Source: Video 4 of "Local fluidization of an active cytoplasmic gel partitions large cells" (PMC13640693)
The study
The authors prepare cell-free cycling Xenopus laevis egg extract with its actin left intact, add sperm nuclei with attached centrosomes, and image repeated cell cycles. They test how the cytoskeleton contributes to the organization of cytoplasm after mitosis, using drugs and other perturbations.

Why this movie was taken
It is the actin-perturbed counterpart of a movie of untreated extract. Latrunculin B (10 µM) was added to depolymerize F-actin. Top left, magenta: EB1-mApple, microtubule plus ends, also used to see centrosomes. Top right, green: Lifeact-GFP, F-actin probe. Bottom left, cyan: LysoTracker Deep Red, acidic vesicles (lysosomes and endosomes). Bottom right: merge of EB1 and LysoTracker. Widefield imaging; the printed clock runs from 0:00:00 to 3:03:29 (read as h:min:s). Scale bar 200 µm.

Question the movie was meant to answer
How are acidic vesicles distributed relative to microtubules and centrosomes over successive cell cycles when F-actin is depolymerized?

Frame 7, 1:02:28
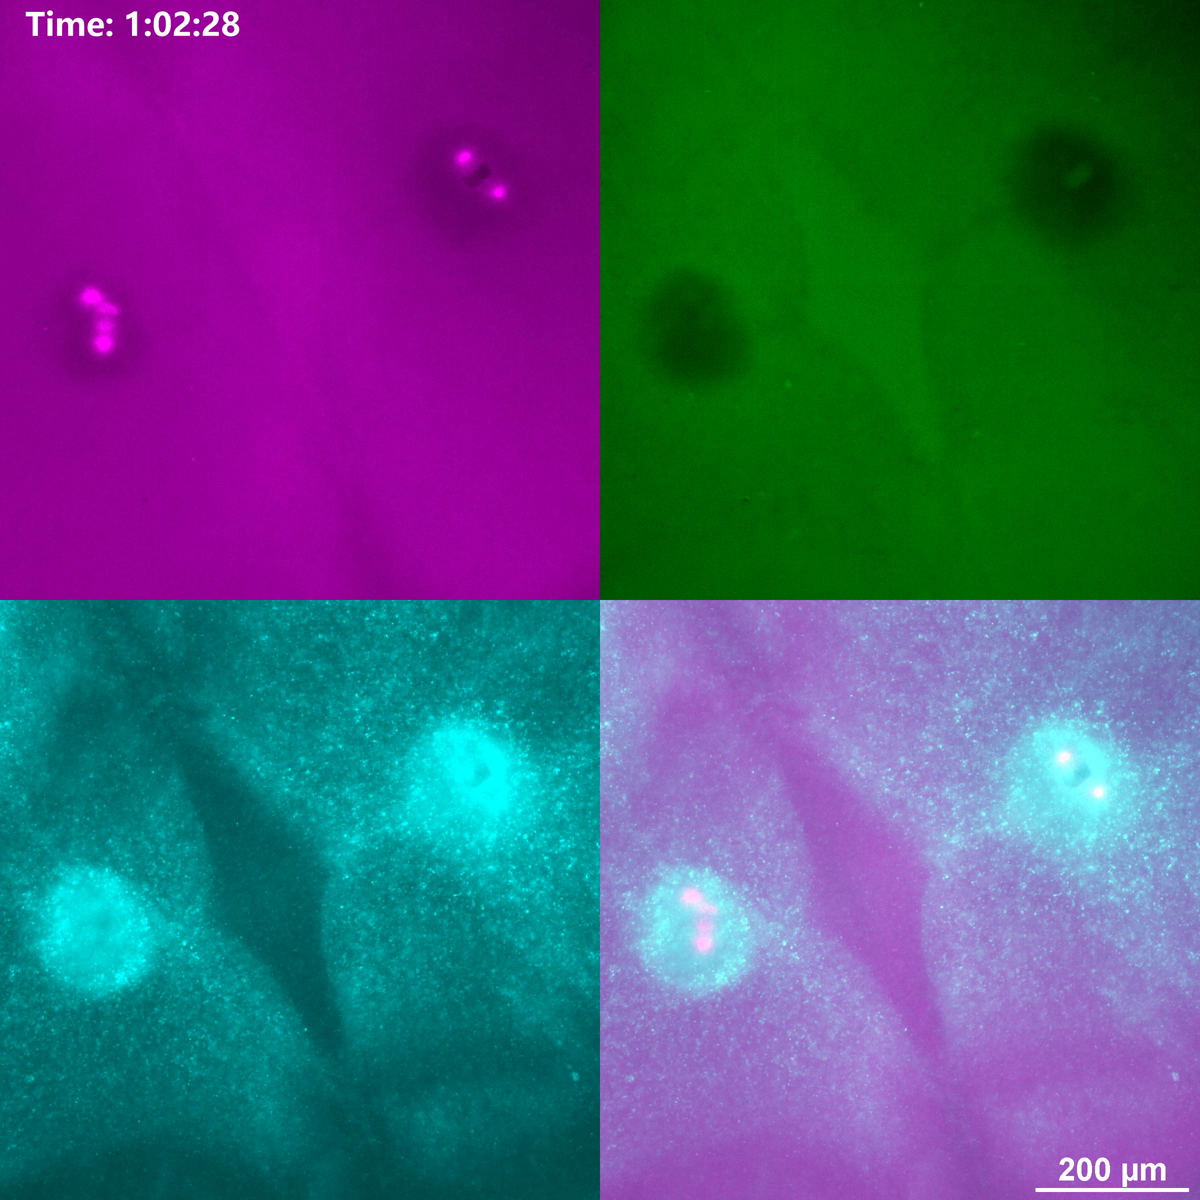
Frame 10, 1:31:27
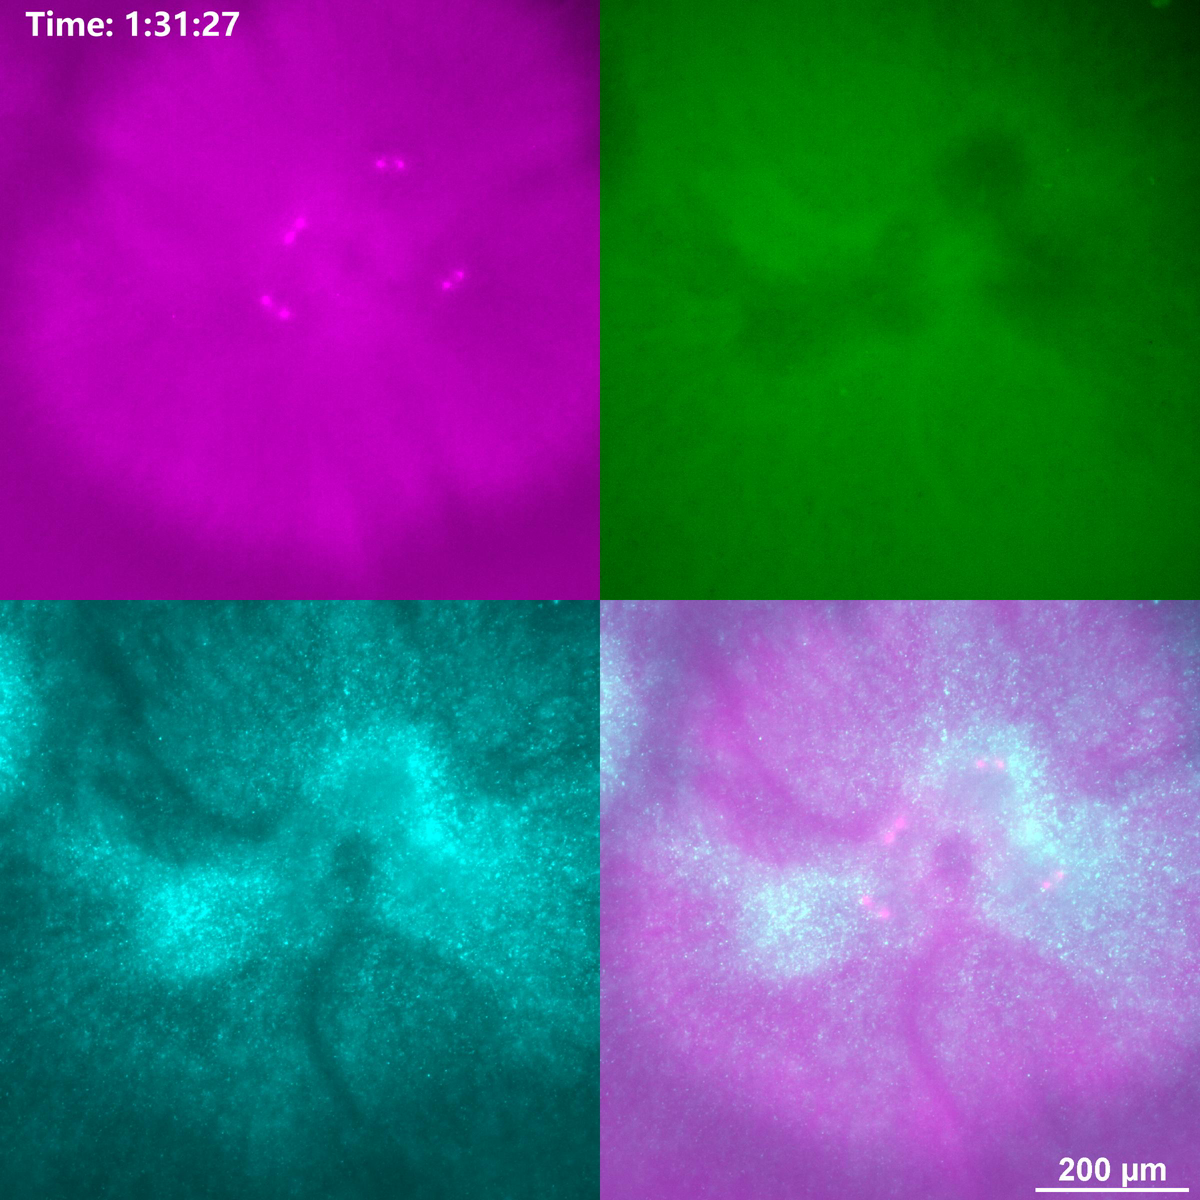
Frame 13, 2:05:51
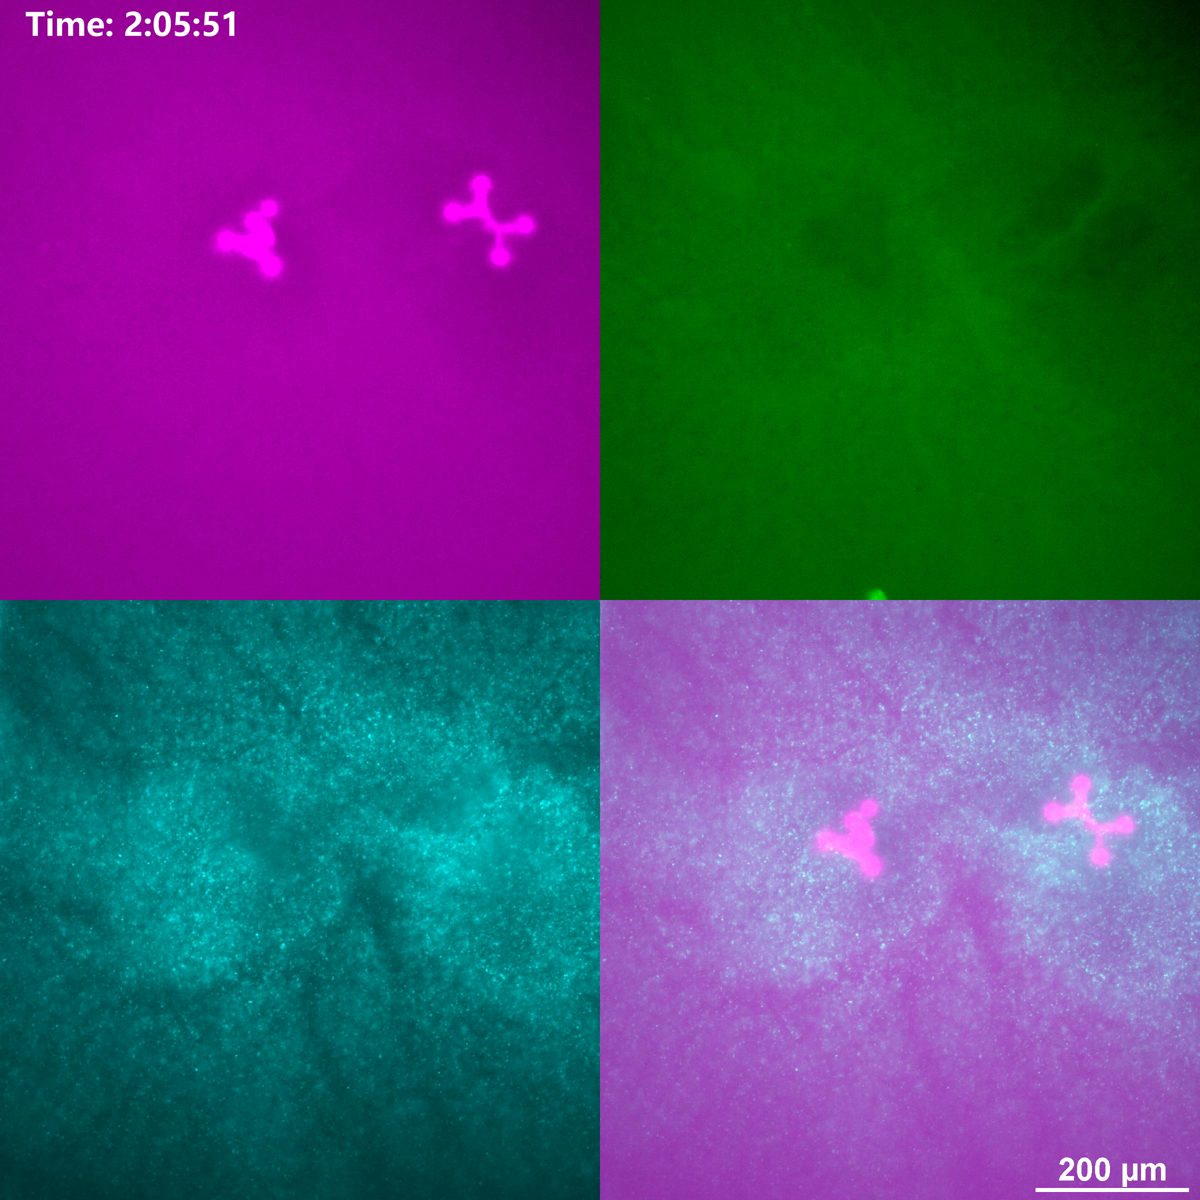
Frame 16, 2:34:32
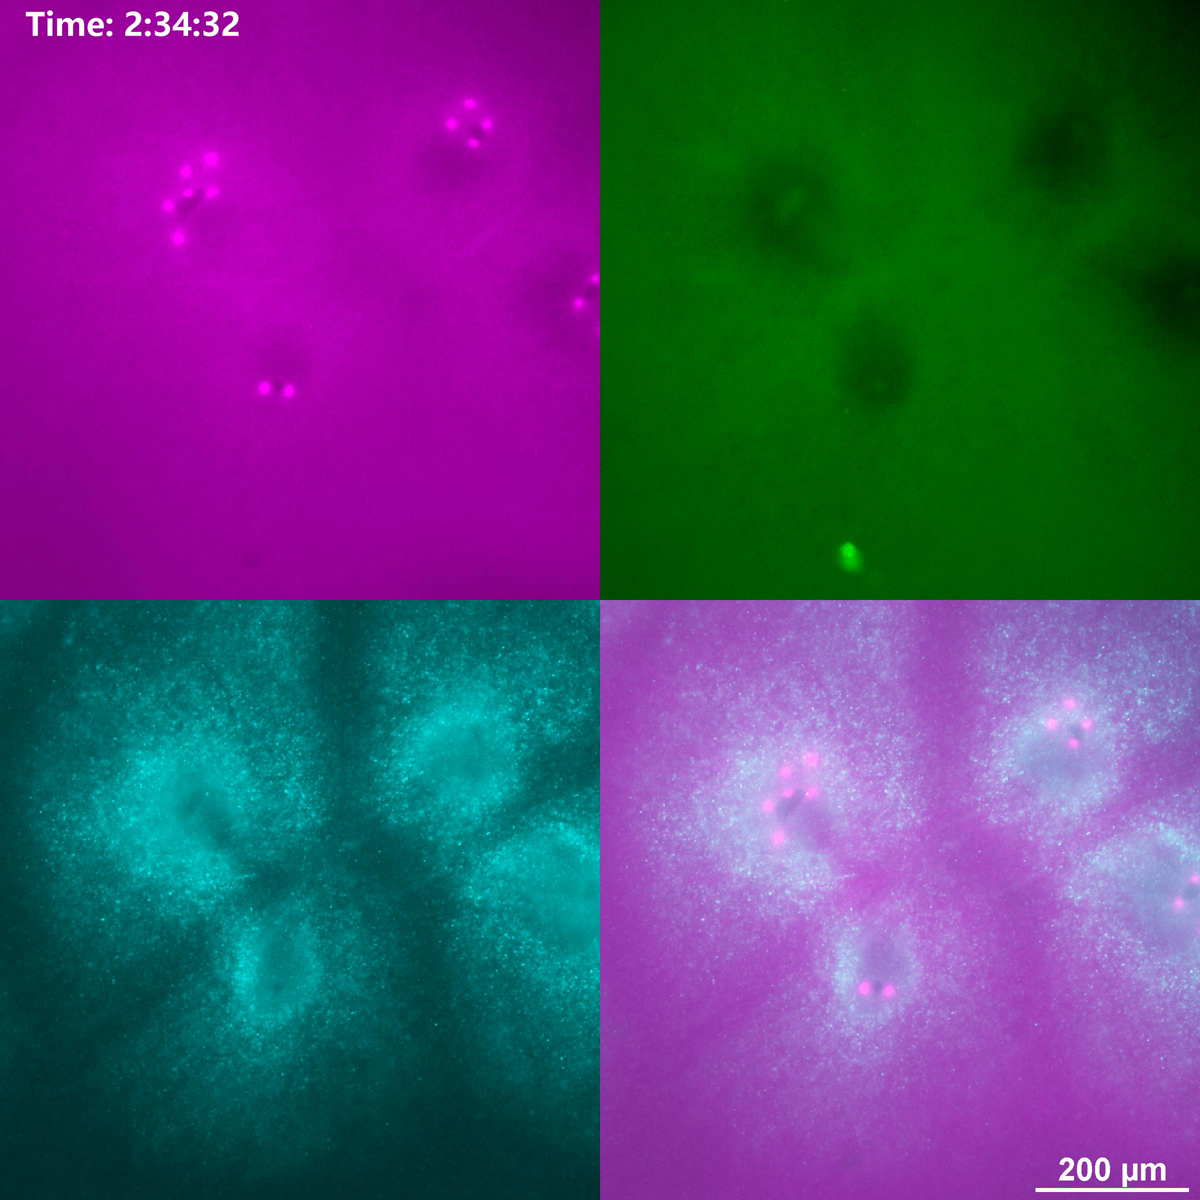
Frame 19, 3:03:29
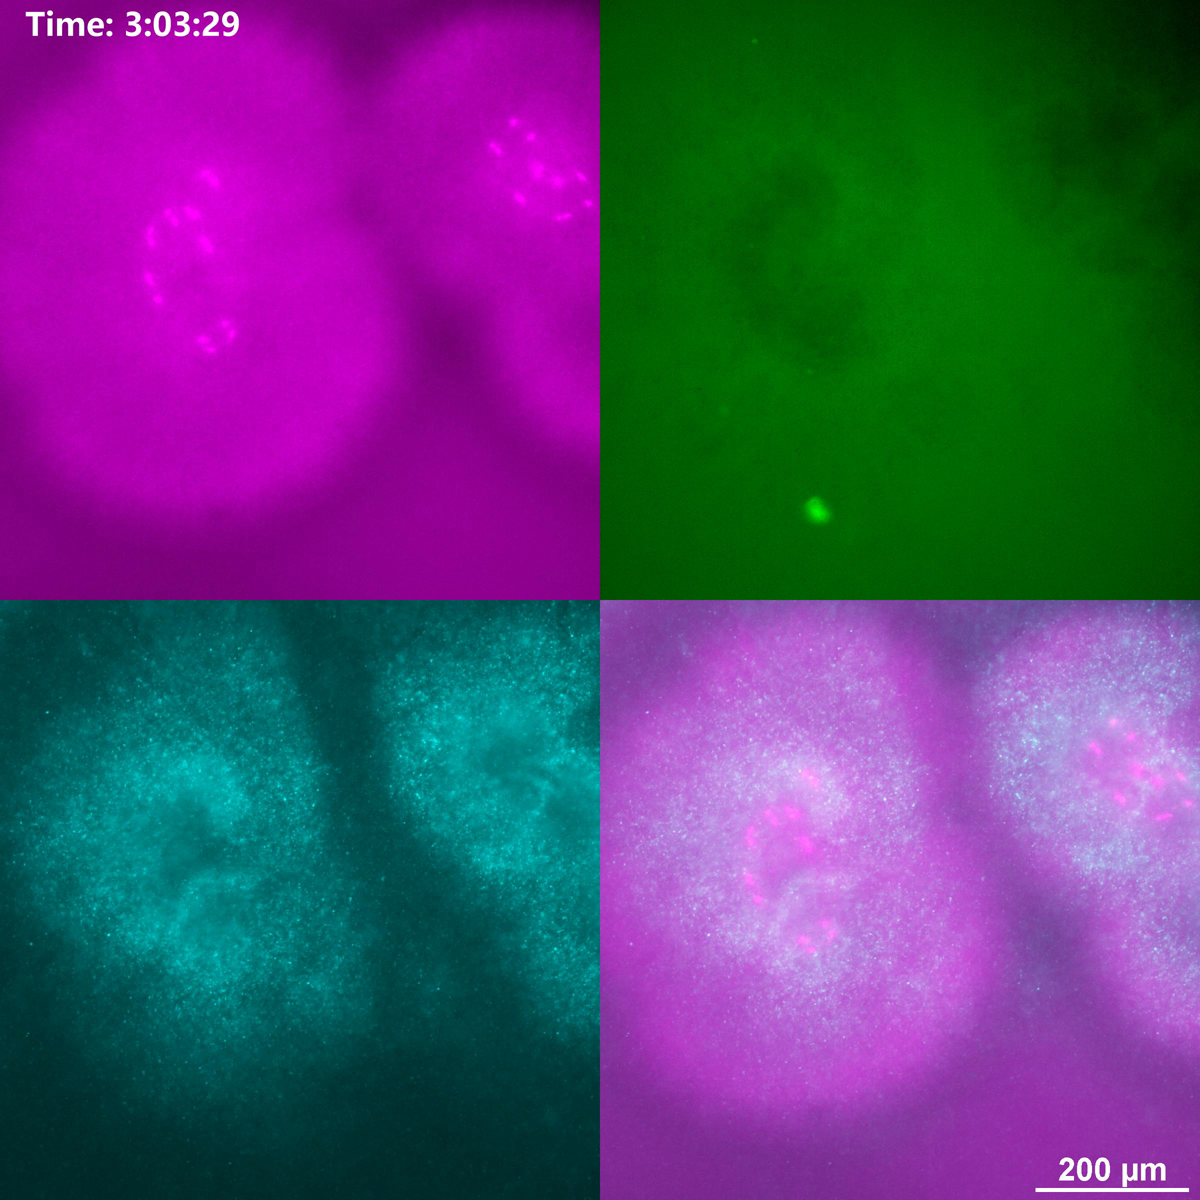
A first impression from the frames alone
Converging spindles are bent, with the middle rather than the poles pointing at the neighbour. In frame 8 both spindles are bowed and their EB1-rich middles bulge toward each other. The near spindle is already bowed that way in frame 7. In frame 17 the two-poled spindle is a V with its apex toward the six-poled array. If astral microtubules pulled on the poles, the poles should lead. A leading middle suggests that force acts on the chromatin or spindle body, or that the poles lag because their asters drag vesicles and cytoplasm. Neither the background nor the notes mention this shape.

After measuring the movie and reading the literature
Colliding spindles bow middle-first, but still spindles bend too
In one movie of frog egg extract treated to remove actin filaments, all five measurable division spindles (three meeting events, two of the five already fused together) were bent with their middles toward the neighbour, but spindles that hardly moved in another of the paper's movies were bent about as strongly, so the bend does not reveal what draws spindles together.

What could not be tested comes first. Ten-minute frames cannot show which part of a spindle moves first; there is no DNA label, dynein inhibition or second actin-depleted movie; and bow direction coincides with travel and with the old midplane. The mechanism is therefore unknown.

The shape is real. With actin depolymerised, two spindles come together between 1:02 and 1:12. At 1:12 (frame 8) they are bowed by 15 and 18 um, over pole distances of 61 and 77 um, with middles 17 and 4 degrees from the partner's direction. The left one is bowed 11 um that way at 1:02, 540 um away; the right one had not assembled, and its chromatin lay slightly away from the partner. Two V-shaped spindles in frame 13 and the V in frame 17 follow suit. That is five of five scorable spindles in three of three events, one movie. The frame-13 pair is already fused at its apices, so only three of the five were unfused. Counted by event, p is 0.125, not significant. Three crowded arrays were not scorable.

Nor is bending special to convergence. In a movie matching the caption for actin-intact extract, spindles assemble as U-shapes and bananas. Median bends are 58 and 32 degrees; 15 of 21 exceed 20 degrees. Ten of them moved a median of 16 um in 10.7 min. Ten of those fifteen bow toward the nearest neighbour, as chance readily gives. A bent spindle therefore does not by itself report a towing force.

Is direction set during convergence? In the first pair nuclei sat on the pole axis or slightly away from the partner just before assembly, so a pre-existing offset does not explain them. Other precursors are mixed: +5.5 and -3.2 um for the fused pair, +5.7 um for the V. Bulk flow clearly occurs: the dark midplane is pushed into a hairpin round the left spindle. Its tip alone is too gently curved, 4.5 um over a spindle length, though accumulated strain was not modelled. Vesicle signal at the right spindle shifts from symmetric to lagging, consistent with asters being held back but not proof.

The source text reports the parent event: actin loss makes nuclei and centrosomes collapse together, with multipolar spindles and chaotic flows. I found no bow described; its figures could not be opened. Pelletier 2020 gives transport and flow background. Remembered spindle-fusion work was not retrievable.

Verdict: shape confirmed, bending ordinary, neighbour-directed bias unproven, cause untested.

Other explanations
1. Chance direction of ordinary bends: 3/3 events p = 0.125; static spindles point widely (2 to 176 deg). About 40%, the leading rival.
2. Nucleus already on the partner's side: against in the first pair (about 0 or away); mixed in the frame-13 precursors (+5.5, -3.2); possible for the frame-17 V (+5.7). About 15% as main cause.
3. Converging bulk flow: seen, the dark midplane is pushed into a hairpin ahead of the left spindle. Its tip radius of 106 um gives 4.5 um over a 61-um chord against the measured 15 um, so shape alone is too gentle; accumulated strain was not modelled. About 25%.
4. Fusion at the middles with poles splayed (frame 13), or pole-pole repulsion at close range: fits frame 13, cannot explain frame 7 at 540 um. About 25% for close pairs.
5. Tilt in projection: a straight tilted spindle projects straight (geometry). Out-of-focus EB1 could exaggerate a bend. Under 5%.
Rivals can act together, so figures do not sum to 100.

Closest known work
Nearest opened: PMC13640693 itself (passages). Same: collapse, multipolar spindles and flows after actin loss. Left as new: only the bowed shape and its direction, 5 of 5 spindles in 3 events. PMC7759381, Pelletier 2020 (opened, passages): dynein and actomyosin aster movement, faster inward organelle transport in cytochalasin D, cytosol advection; differs in treating separating interphase asters, with no bent spindles in the passages returned. PMC6120957 (abstract only): bending and twisting moments in human spindle bundles. PMC12669695 (abstract only): chromosome sets bend around poles without Aurora A. Dynein-driven spindle fusion in Xenopus extract (remembered, Gatlin and colleagues) was searched three ways, not found in the open collection and not read, so it may already show such shapes.

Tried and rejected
Bending as specific to LatB or convergence (static spindles bend about as much). Nuclear offset as the general cause (about zero or away in the first pair, mixed elsewhere). Hairpin flow front as sole cause of bow size (4.5 um against 15 um). Simple tilt. Treating 5 of 5 as five independent tests (two are fused together; 3 events give p = 0.125). Failed scripts: missing module, syntax error, all rerun. No tool calls remained for further tests at revision.

